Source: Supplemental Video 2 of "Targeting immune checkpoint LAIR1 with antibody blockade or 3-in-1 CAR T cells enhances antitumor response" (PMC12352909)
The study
The authors ask what LAIR1, a collagen-binding receptor found mainly on M2-like macrophages, does in tumors, using mouse tumor models, human cell cocultures, blocking antibodies and engineered T cells.

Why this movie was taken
It is one of four live recordings of a 3D coculture. M2-like macrophages (green) and T cells (red), both derived from the same human donor's blood cells, are cultured with spheres of CD70+ U87 human glioblastoma cells (blue-white) at a ratio of 5:1:2.5. Videos 1 and 2 use CD70-targeting CAR T cells (8R-70CAR); videos 3 and 4 use non-antigen-specific T cells. Cultures received control IgG or anti-LAIR1 antibody, 5 μg/mL daily. From the listing order this is most likely CAR T cells with anti-LAIR1, but the available legend is cut off, so the antibody is not certain. Single panel; printed clock 0 to 107 h, 108 frames, so about 1 h per frame; scale bar 100 μm.

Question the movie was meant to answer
How do the T cells, macrophages and tumor cells move, contact one another and change in number or extent over time under this treatment?

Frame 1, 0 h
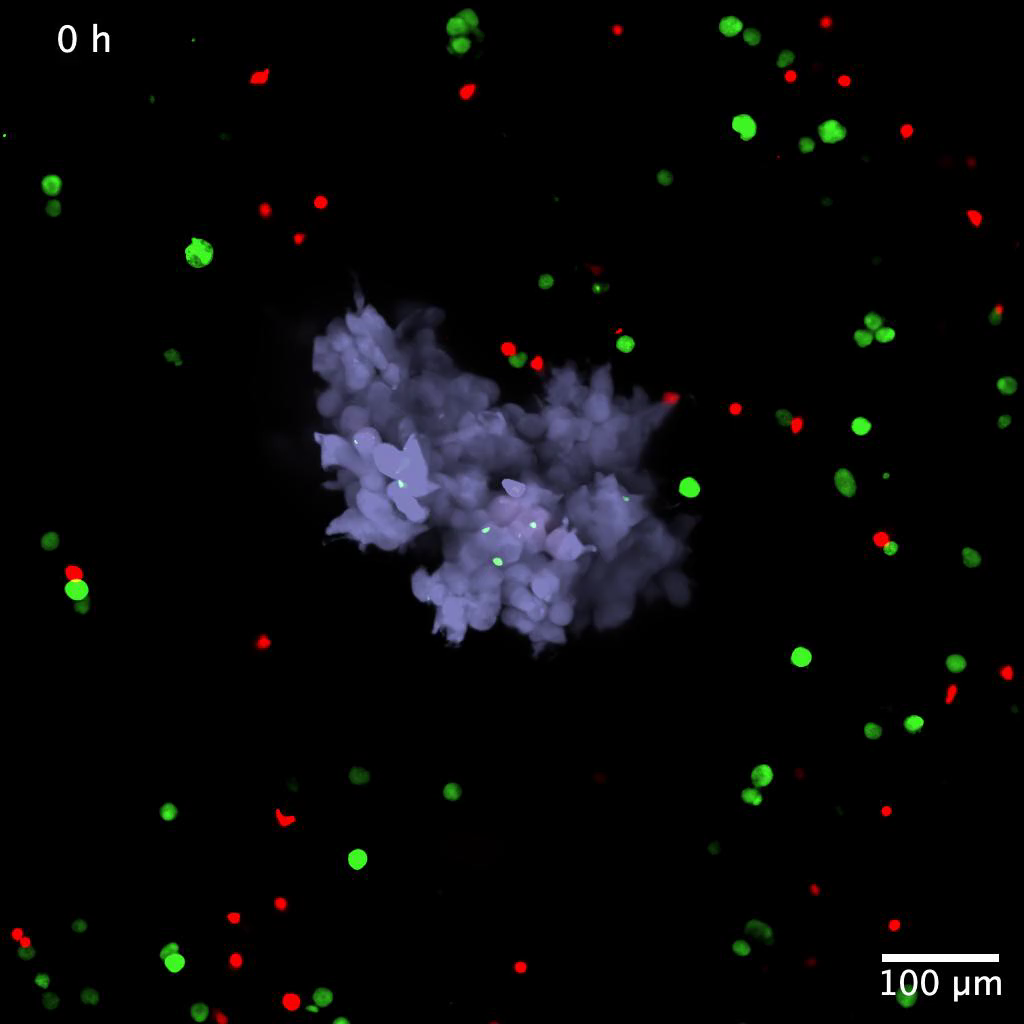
This coculture rebuilds a small piece of a glioblastoma's immune conflict. The CD70+ U87 cells form the target. The T cells, most likely 8R-70CAR cells, should kill by binding CD70, forming a synapse and releasing perforin and granzymes; in other CAR T systems, this engagement also drives clustering and division. M2-like macrophages usually restrain such responses through suppressive cytokines, metabolic competition and matrix production. LAIR1 on these macrophages binds collagen and signals through inhibitory ITIM motifs, so blocking it could shift them toward supporting T cells. LAIR1 also restrains CD8+ T cells in lung tumors (PMC7481212), so an antibody could act on either cell type. Which antibody this culture received is not certain, and this single movie cannot isolate its effect.

At 0 h the immune cells have barely engaged the tumor. The U87 cells hold together as a lobed aggregate roughly 320 μm across, with many distinct cell bodies and pointed protrusions at its margin, so the mass looks largely intact. Macrophages, about 15–20 μm wide, are mostly round and scattered, not yet spread. The smaller T cells are mostly single; a few are elongated, suggesting motility, and one touches or overlies the tumor edge. A few T cells abut macrophages, perhaps by chance. Small macrophage-label spots over the tumor are too small for whole macrophages, possibly fragments or label taken up by tumor cells.

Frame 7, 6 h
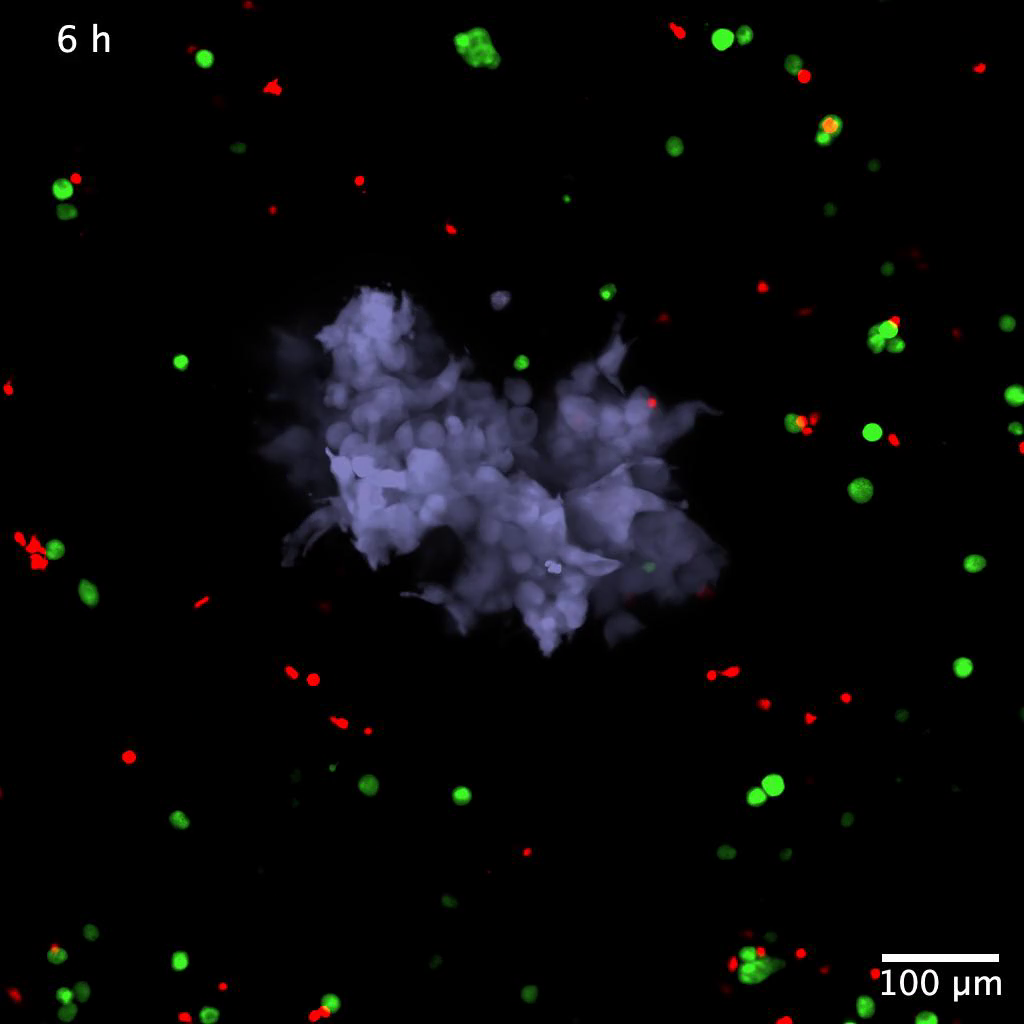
The T cells are searching while the tumor cells begin to invade outward. T cells change position and shape between hourly frames, consistent with amoeboid migration, whereas most macrophages shift little. Several T cells gather beside macrophages, including a small cluster at the left edge, possibly through adhesion or chemokines. One T-cell signal overlaps a macrophage; stacking in depth or engulfment could both explain this.

T cells appear over the tumor only briefly, so stable killing synapses are not evident. The U87 aggregate loosens at its margins and widens to roughly 400 μm, as cells send out tapered processes, probably actin-driven. One small rounded tumor-labelled body has separated by 2 h and stays nearby; it could be a shed cell or a dying one. A macrophage beside the tumor meets a protrusion at 4 h, then leaves view.

The macrophage-label spots over the tumor vanished within an hour, favoring passing fragments over label taken up by tumor cells.

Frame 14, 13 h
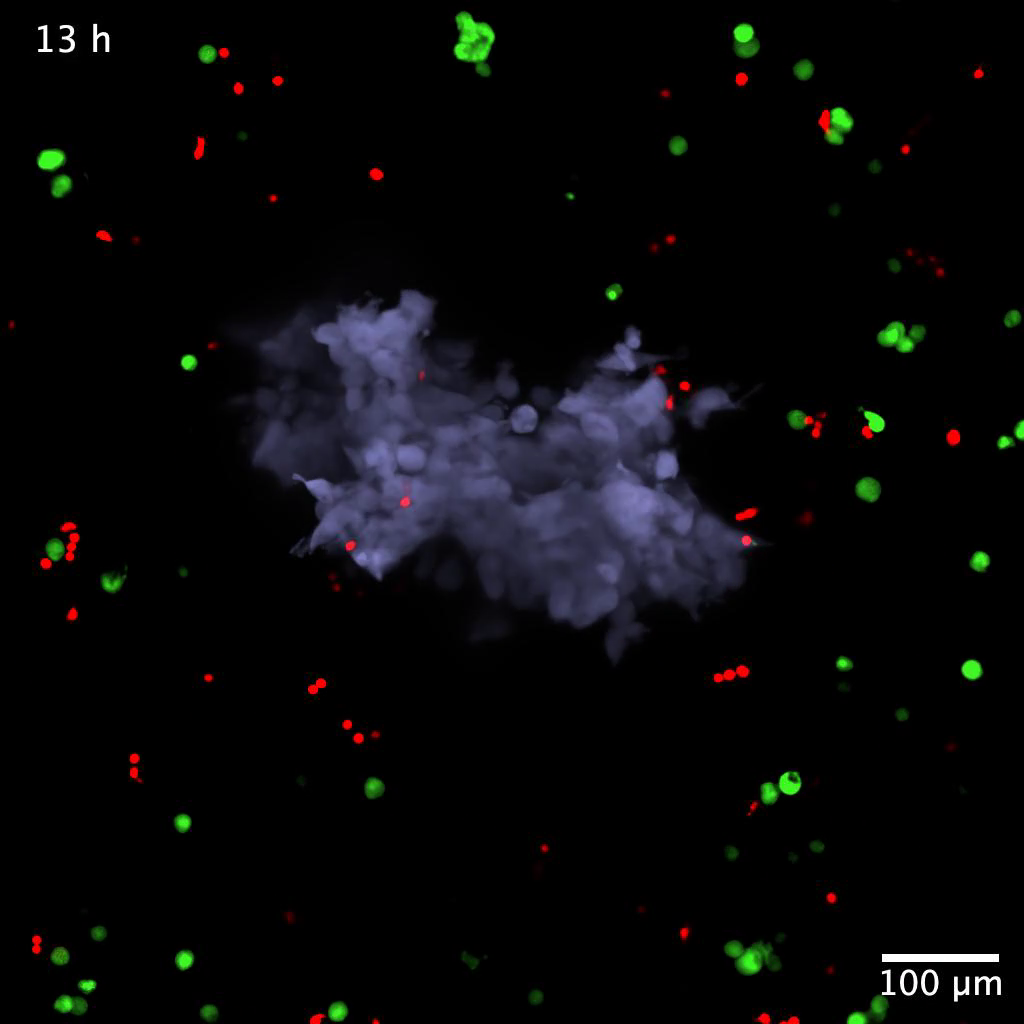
The T cells have moved from searching to engaging the tumor. Only one or two touched or overlay the U87 mass at 6 h, but by 13 h about eight lie along its margins or over it. Their positions still shift hourly, so they are probably probing targets, and overlap alone cannot prove synapses. If these are CAR T cells, CD70 recognition could be slowing them there.

The tumor shows no clear loss. It spreads to roughly 440 μm and its cell bodies merge into a flatter sheet. One granular, rounded cell persists in the upper notch from about 8 h, perhaps dying. Another rounds up on a protrusion by 11 h and is replaced by smaller bodies at 13 h, through either division or fragmentation.

Some single T cells become doublets, compatible with early division or pairing. T cells remain beside several macrophages. The earlier T cell–macrophage overlap comes and goes, favoring contact or stacking over engulfment. One macrophage has developed a dark cavity, possibly a vacuole or an engulfed unlabelled particle.

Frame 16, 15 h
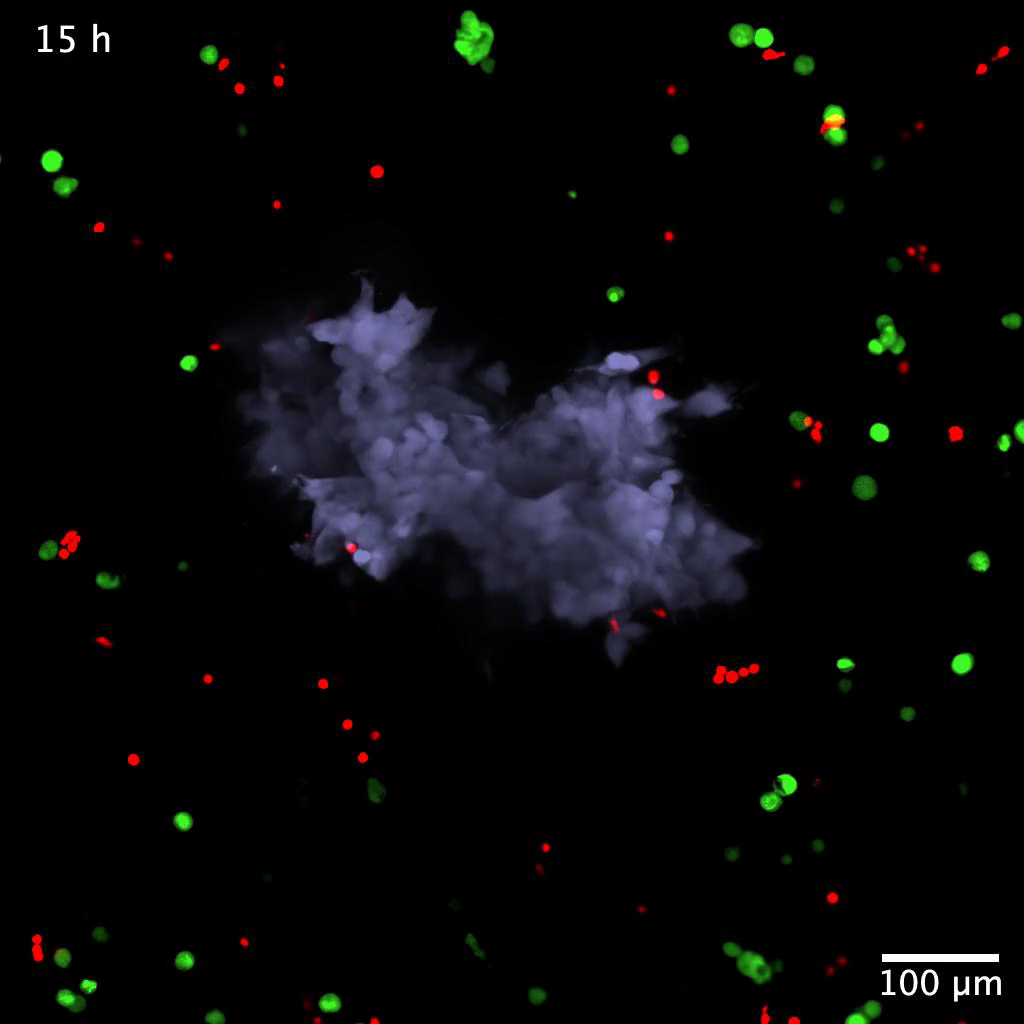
Some T cells are now staying with the tumor while others move on. One keeps its place on the lower-left lobe through all three hours, and two or three occupy the notch beside the upper-right outlying cell throughout, although individuals may exchange. Both T cells at the pointed right tip leave by 14 h, and two appear near the lower lobe at 15 h. CD70 binding could produce such arrest, but synapses are unproven.

The U87 mass still spans about 440 μm. A rounded cell on the upper-right protrusion becomes two abutting bodies by 15 h, probably division. The rounded cell in the upper notch loses definition and disappears, through death, respreading or movement out of focus.

Two T-cell doublets become singles, which favors transient pairing over division as suggested earlier. The chain below the tumor grows from three cells to five, at least partly by recruitment. T-cell signal increasingly overlaps a macrophage pair, whereas another T cell leaves its macrophage, which rounds up.

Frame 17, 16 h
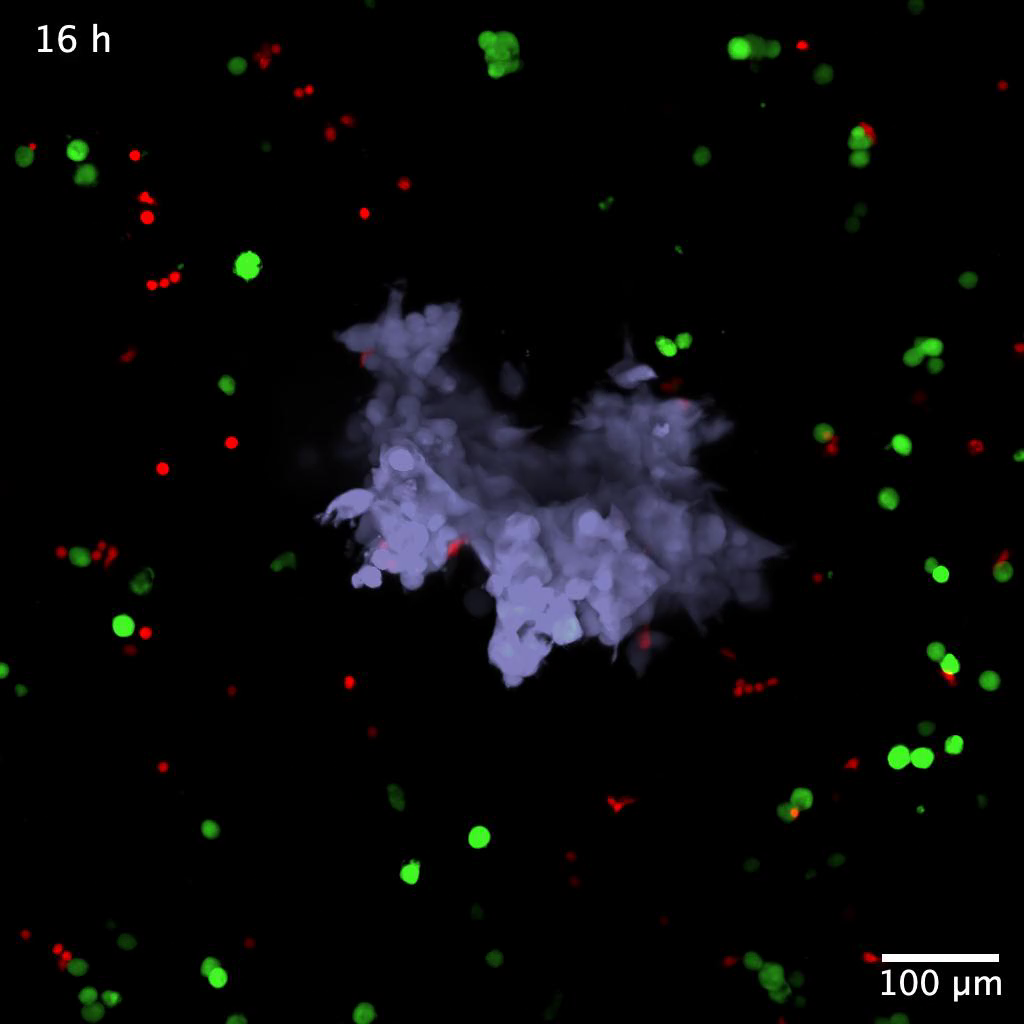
The culture was probably handled between 15 and 16 h, so the tumor's sudden new outline cannot be read as cell behavior. Macrophages, the T-cell chain and recognizable parts of the tumor shift together by about 23 μm. All four cultures of this experiment jump at the same hour, each by a different amount, which fits moving the plate for medium exchange or the daily antibody dose and then re-imaging at a slightly different depth or angle.

A changed depth would explain much of the rest. The T-cell chain keeps its arrangement but dims, bright macrophages appear where none were seen, and the U87 mass loses its dim left flank while a bright lobe of rounded cells appears along its lower margin. Some real folding or tearing during handling is possible, but retraction or T-cell killing is a weak explanation for a change this wide and sudden.

T-cell signal is still found at the upper-right notch, on the lower-left lobe and beside the lower protruding tumor cell, compatible with attachment there. An elongated T cell now lies in the lower cleft, newly arrived or newly in focus. T-cell signal also stays with the macrophage pair, now at its edge, favoring contact over engulfment. The presumed dividing tumor pair is now one angular profile, leaving division uncertain. Positions and counts before and after this hour are only loosely comparable.

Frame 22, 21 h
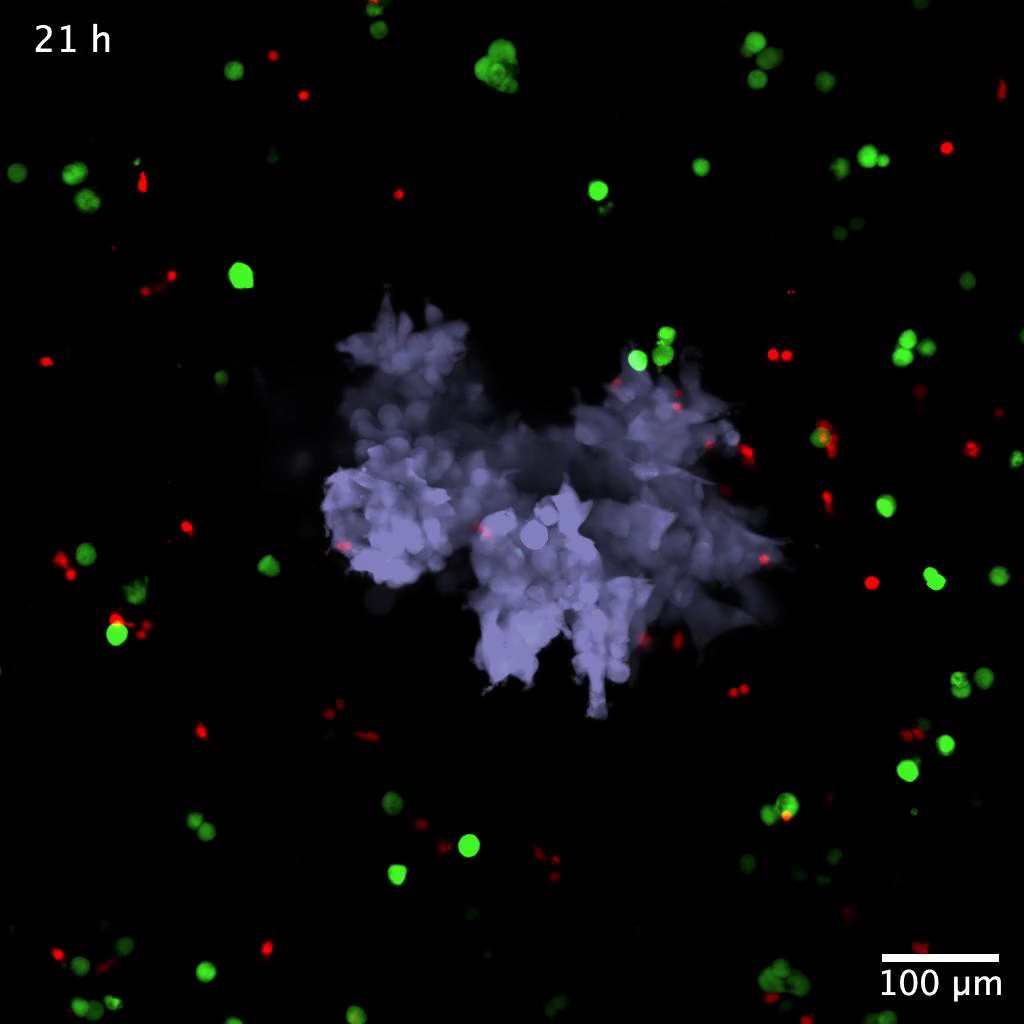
The T cells are accumulating on the tumor, and some are now staying, with a first local sign of tumor damage beside one of them. In the lower cleft, where an elongated T cell lay at 16 h, a spray of tiny tumor-labelled bodies appears at 17 h and is gone by 18 h, while T-cell signal moves onto the adjoining central lobe. That fits an early apoptotic break-up, although debris freed by the 16 h disturbance is possible.

T cells on or beside the mass rise from about six or seven to ten or eleven, mostly along the upper-right lobe. One holds the right tip from 18 h, and two stay by the lower-right cells from 17 h. CD70 binding could arrest them, but synapses remain unproven.

The mass still spans about 400 μm. Its lower lobe splits, and a process growing from 19 h thickens as cells probably advance along it. The left lobe draws in its pointed process and becomes compact. Two or three smooth, rounded cells appear on the central lobe from 20 h, entering mitosis or dying. Pale patches there carry added macrophage-channel signal, perhaps macrophages at another depth.

Macrophages gather at the upper-right tip, and by 21 h one overlaps it. The T-cell chain below the tumor shrinks from four to two, so such chains are loose associations more than growing clones.

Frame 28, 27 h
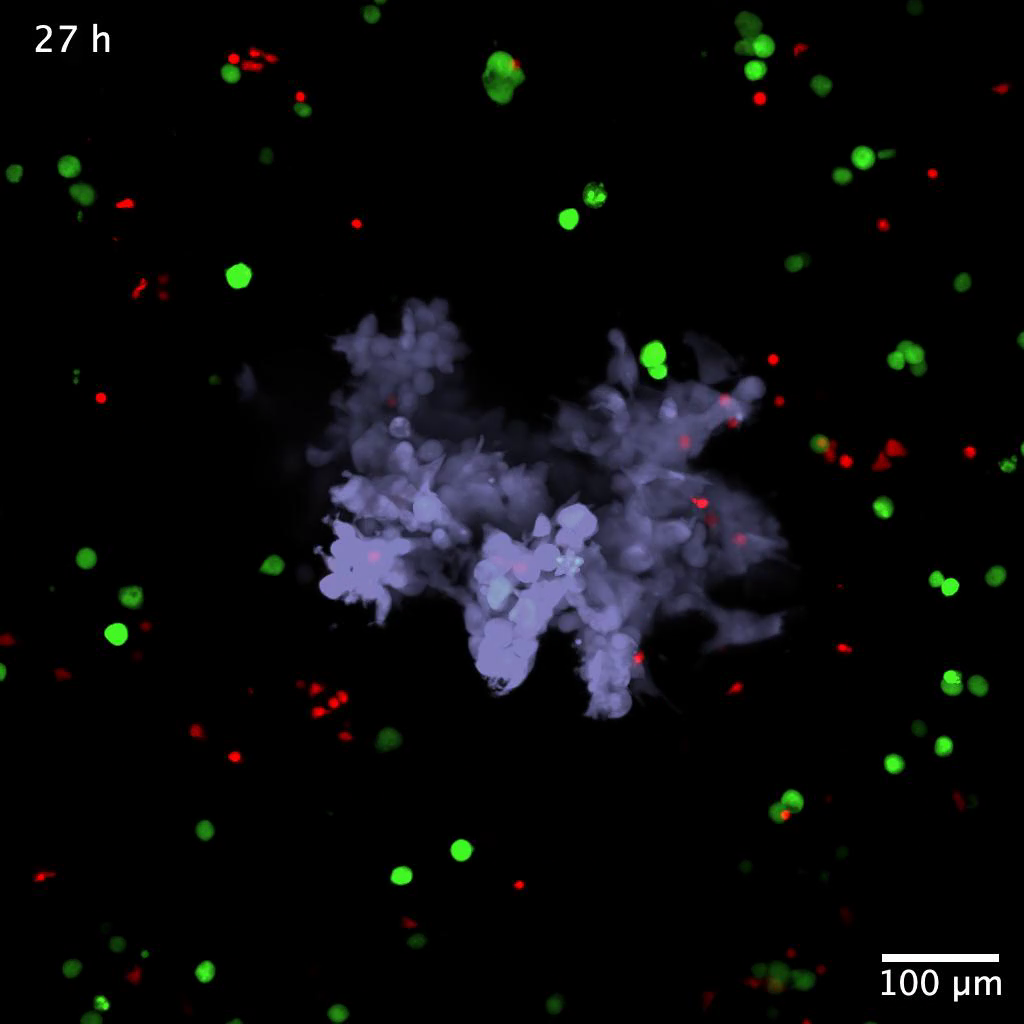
Some tumor cells now seem to be dying, the first damage that lasts several hours. In the central lobe, one tumor cell becomes pale and speckled at 24 h, and by 25 h a cluster of small bodies lies nearby and persists to 27 h, suggesting apoptosis. Pale cells also appear in the left lobe at 26 h and elsewhere in the central lobe at 27 h, but without fragmenting. Similar pale patches came and went at 16–20 h, so paleness alone does not mark death; macrophage label at another depth or autofluorescence could add that signal.

From 23 h the left lobe contracts into a dense, knobbly clump and pulls away from the tissue above. One T-cell signal stays on it throughout, and another lingers in the neighbouring cleft, then overlies the central lobe. CAR-driven killing fits, although synapses are not resolved and about ten T cells on the tumor is no further rise. The mass still spans about 410 μm.

T cells cluster away from the tumor too: one beside an upper-left macrophage becomes about five, and a group forms below the left lobe. Recruitment or division could explain both. Macrophages stay at the upper-right tip without visibly penetrating.

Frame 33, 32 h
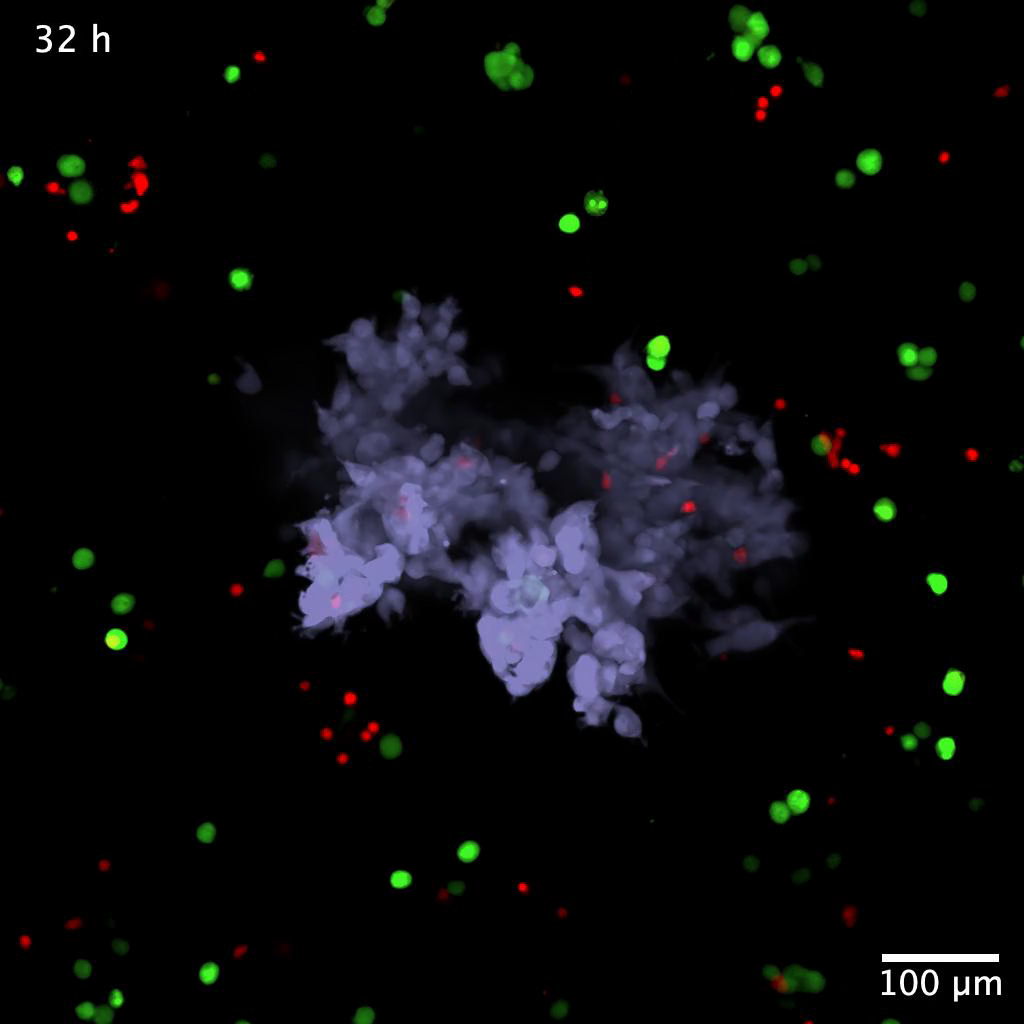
The T cells are probing deeper over the tumor, while U87 damage stays local and the mass keeps spreading. T cells on or beside it number about eleven, barely more than at 27 h, but more now overlie its middle and left. One T cell appears to crawl from the lower-right process into the cleft, stays there at 29–30 h, then leaves. Such brief stops suggest serial probing, with killing unproven.

The tumor reaches roughly 430 μm, and a teardrop-shaped cell emerges from its lower-right tip by 30 h. The left lobe spreads outward and by 32 h nearly meets the tissue above, so its earlier contraction was not simply terminal collapse. The fragmented central cluster gives way to a diffuse pale patch with a rounded body, perhaps debris or a macrophage at another depth.

The T-cell group at the upper-left macrophage disperses as another forms beside a nearby macrophage pair, favoring migration and recruitment over division there.

